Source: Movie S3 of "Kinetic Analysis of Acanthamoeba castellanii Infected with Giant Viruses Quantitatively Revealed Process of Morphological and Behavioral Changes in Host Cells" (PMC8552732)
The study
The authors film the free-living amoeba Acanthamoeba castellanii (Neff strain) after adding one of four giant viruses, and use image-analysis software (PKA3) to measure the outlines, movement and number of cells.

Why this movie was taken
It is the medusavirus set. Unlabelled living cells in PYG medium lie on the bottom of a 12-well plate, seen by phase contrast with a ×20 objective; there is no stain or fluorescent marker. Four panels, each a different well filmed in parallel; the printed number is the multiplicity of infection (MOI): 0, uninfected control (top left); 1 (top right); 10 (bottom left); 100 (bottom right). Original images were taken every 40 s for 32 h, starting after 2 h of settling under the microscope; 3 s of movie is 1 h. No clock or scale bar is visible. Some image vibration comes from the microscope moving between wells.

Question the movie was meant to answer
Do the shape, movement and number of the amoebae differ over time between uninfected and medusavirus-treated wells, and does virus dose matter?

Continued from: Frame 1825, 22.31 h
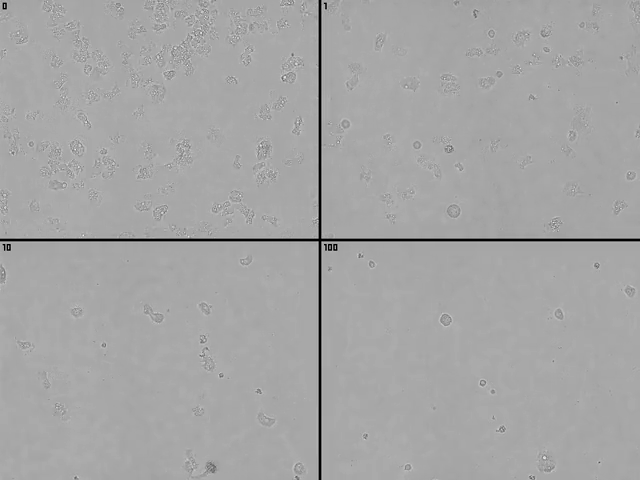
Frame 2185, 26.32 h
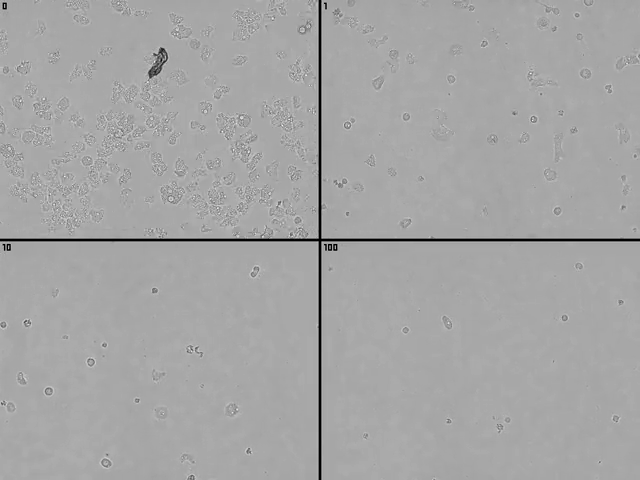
Infection now appears to push most MOI 10 cells, as well as those at MOI 100, out of the trophozoite form. At MOI 10 the cell that had stretched into two lobes is a single round body again by 22.5 h, so it did not divide. The lobed, vacuolated crawlers thin out and small, smooth or dense bodies dominate, although a giant amoeba still works its way along a field corner until about 24.3 h. One dense body, and from about 22.5 h a curled pair near the field centre, keep their sites.

At MOI 100 the big lobed crawler is gone by 23.0 h. The resident broad round cell then narrows slowly, pinches briefly into two lobes near 24.3 to 24.6 h, and returns to a single narrow oval at nearly the same place, having lost roughly a third of its width. A failed attempt to divide, water loss or injury could explain this. Its small former partner, fixed for hours, starts to drift at about 25.3 h, so its attachment has weakened. Medusavirus is reported elsewhere to cause encystment-like change in part of the population at about two days, while other cells lyse [PMC6450098]; no cyst wall or lysis is resolved here.

At MOI 1, compact round cells now rival the remaining crawlers, strengthening the delayed, dose-dependent response.

The control grows denser with lobed, motile cells, fitting continued division, though edge crossing remains possible. Its debris re-enters by 23.0 h and crosses most of the field, so traction persists.

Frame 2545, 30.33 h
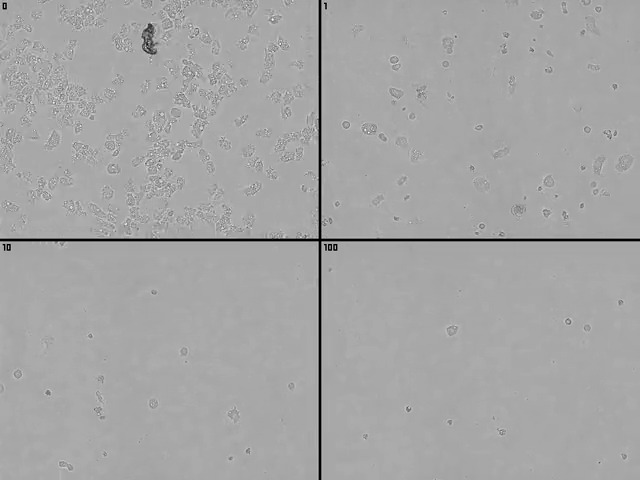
By about 30 h the wells have diverged into growing, mixed and largely stalled populations. Control trophozoites stay dense and lobed, gathering and dispersing over tens of minutes; their debris leaves and re-enters the field, so traction is intact.

At MOI 1, lobed, vacuolated crawlers still share the field with many compact round cells, consistent with infection out of step between cells.

At MOI 10, crawlers are scarce and at least two small dense bodies keep their sites. The curled pair breaks up or moves off after about 28.7 h, when a crawler reaches it, so it was probably dislodged. Elsewhere in that well, a two-lobed cell becomes a single oval body by about 28.3 h, arguing against cytokinesis. A spiny cell reshapes its margin while barely travelling, so it still changes shape.

At MOI 100, the shrunken oval broadens from about 28.2 h into a rounder, then angular cell in place, so its contraction was reversible, which argues against a committed cyst or a dead cell. Several neighbours stay fixed; two small round cells drift slowly the same way, probably passively through weak attachment. No cyst wall or lysis is resolved.

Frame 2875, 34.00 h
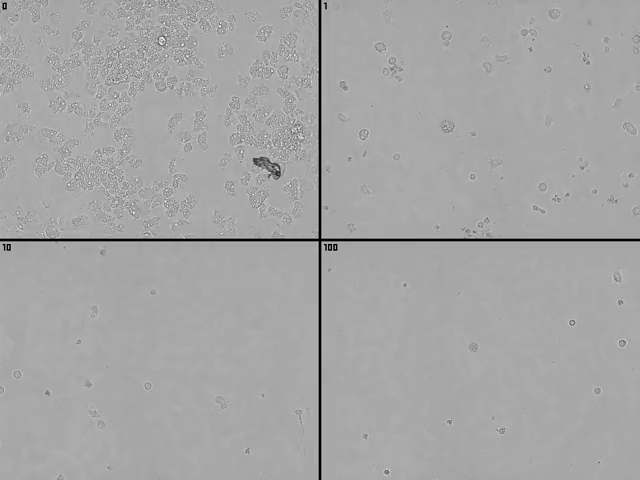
Over the last hours, control amoebae keep multiplying or crowding in, while infected wells stay sparse, with cells impaired rather than fully arrested. Control trophozoites pack into large, vacuole-rich groups that rebuild between frames, and the debris travels over ten cell lengths, often with few cells touching it.

At MOI 1, a very large, round, vacuolated cell shifts in one general direction by about seven diameters without losing its roundness, so a round outline need not mean an inactive cell, though passive drift is possible.

At MOI 10, several small cells hold their sites. The spiny cell rounds up, extends spines again, then becomes lobed while moving about one diameter: its cortical actin still works, but probably without effective traction.

At MOI 100, the angular cell rounds and shifts about two diameters, mostly late, so it is not fixed for good. Two small round cells drift steadily and others enter from the edge, while several neighbours stay fixed, so weak attachment probably varies between cells. No lysis or cyst wall is resolved; the dose trend fits impaired motility and growth, though sparse starting density remains a confounder.

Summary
*Acanthamoeba* trophozoites use actin-driven protrusion, adhesion and traction to crawl and feed, and rich medium lets them divide. At 2 h most cells in all wells were lobed and vacuole-rich, and motility survived the first hours at every dose. Control amoebae stayed active throughout and spread from about 14% to about 70% of the field by 34 h. Uninfected wells in the paper's three other sets rose in the same way, so division is a far better explanation than crowding in.

Virus-treated populations diverged gradually and in order of dose. At MOI 100, cells began to round and hold their places at about 10 to 11 h, and few ordinary crawlers remained by 15.7 h. At MOI 10, cells began to hold their places at about 14 to 16 h; small dense bodies appeared by 18.4 h and dominated by 26 h. MOI 1 cells rearranged freely until about 17 h; compact round cells rivalled crawlers by 26 h and predominated at 34 h. Individual cells were out of step, with large crawlers at MOI 100 as late as 22 h. Probably infection weakened traction and adhesion while leaving some cortical activity. Neither lysis nor a cyst wall was resolved, so the fate of rounded cells is unknown.

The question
Largely yes, for this one set of wells. The 2.00 h frame shows similar cell shapes in every well; at 18.43 and 20.57 h, control cells are lobed and numerous while MOI 10 and 100 are sparse and increasingly rounded; at 34.00 h, only the control is dense and lobed. Movement separates the doses most clearly: after ten minutes, control cells overlap their old positions little more than chance at any time, while overlap rises from about 10 h at MOI 100, 16 h at MOI 10 and 18 h at MOI 1, reaching about 0.6 to 0.7 in all three late on. Covered area stays near 11 to 14% at MOI 1 but falls from 9% to about 2 to 3% at MOI 10 and from 5% to about 2% at MOI 100, partly because cells shrink. Higher dose therefore brings earlier change, but MOI 10 and 100 end much alike. Single small fields, edge crossing, few cells at MOI 100 and its sparse start, which recurs in the paper's other virus sets, prevent firm rates; death, encystment and blocked division remain unseparated.

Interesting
1. Control amoebae tow debris larger than most of them over many cell lengths, from about 5.2 h. A clear-rimmed round body or broad pale cell often clings to it; after that body left at 15.4 h the debris hardly moved until about 18.9 h, when a bright body was on it again. Towing is fairly certain; a single tower is moderately likely. Other amoebae are known to carry cargo by adhesion [PMC6364505]. Test with actin-labelled cells, inert cargo and traction-force microscopy.

2. At MOI 100 one crawler pulled into two halves at about 13.1 h that stayed tethered for nearly five hours, and MOI 10 held a tethered pair from about 16.4 h. Multinucleate cells of this strain divide by stretching such a bridge [PMC7374626], and a shorter-lived tether appeared in the control, so infection may prolong a normal process instead of creating a new one. Low to moderate confidence, given few pairs. Test with nuclear and membrane labels and measured bridge lifetimes in each well.

3. Some affected cells change shape reversibly with little travel: the spiny MOI 10 cell from 30 to 34 h, and the MOI 100 cell that narrowed, pinched and later broadened in place. Adhesion or effective traction may fail before cortical actin does. Low to moderate confidence, given few cells. Test with actin imaging, adhesion assays, viability dye and cellulose staining.

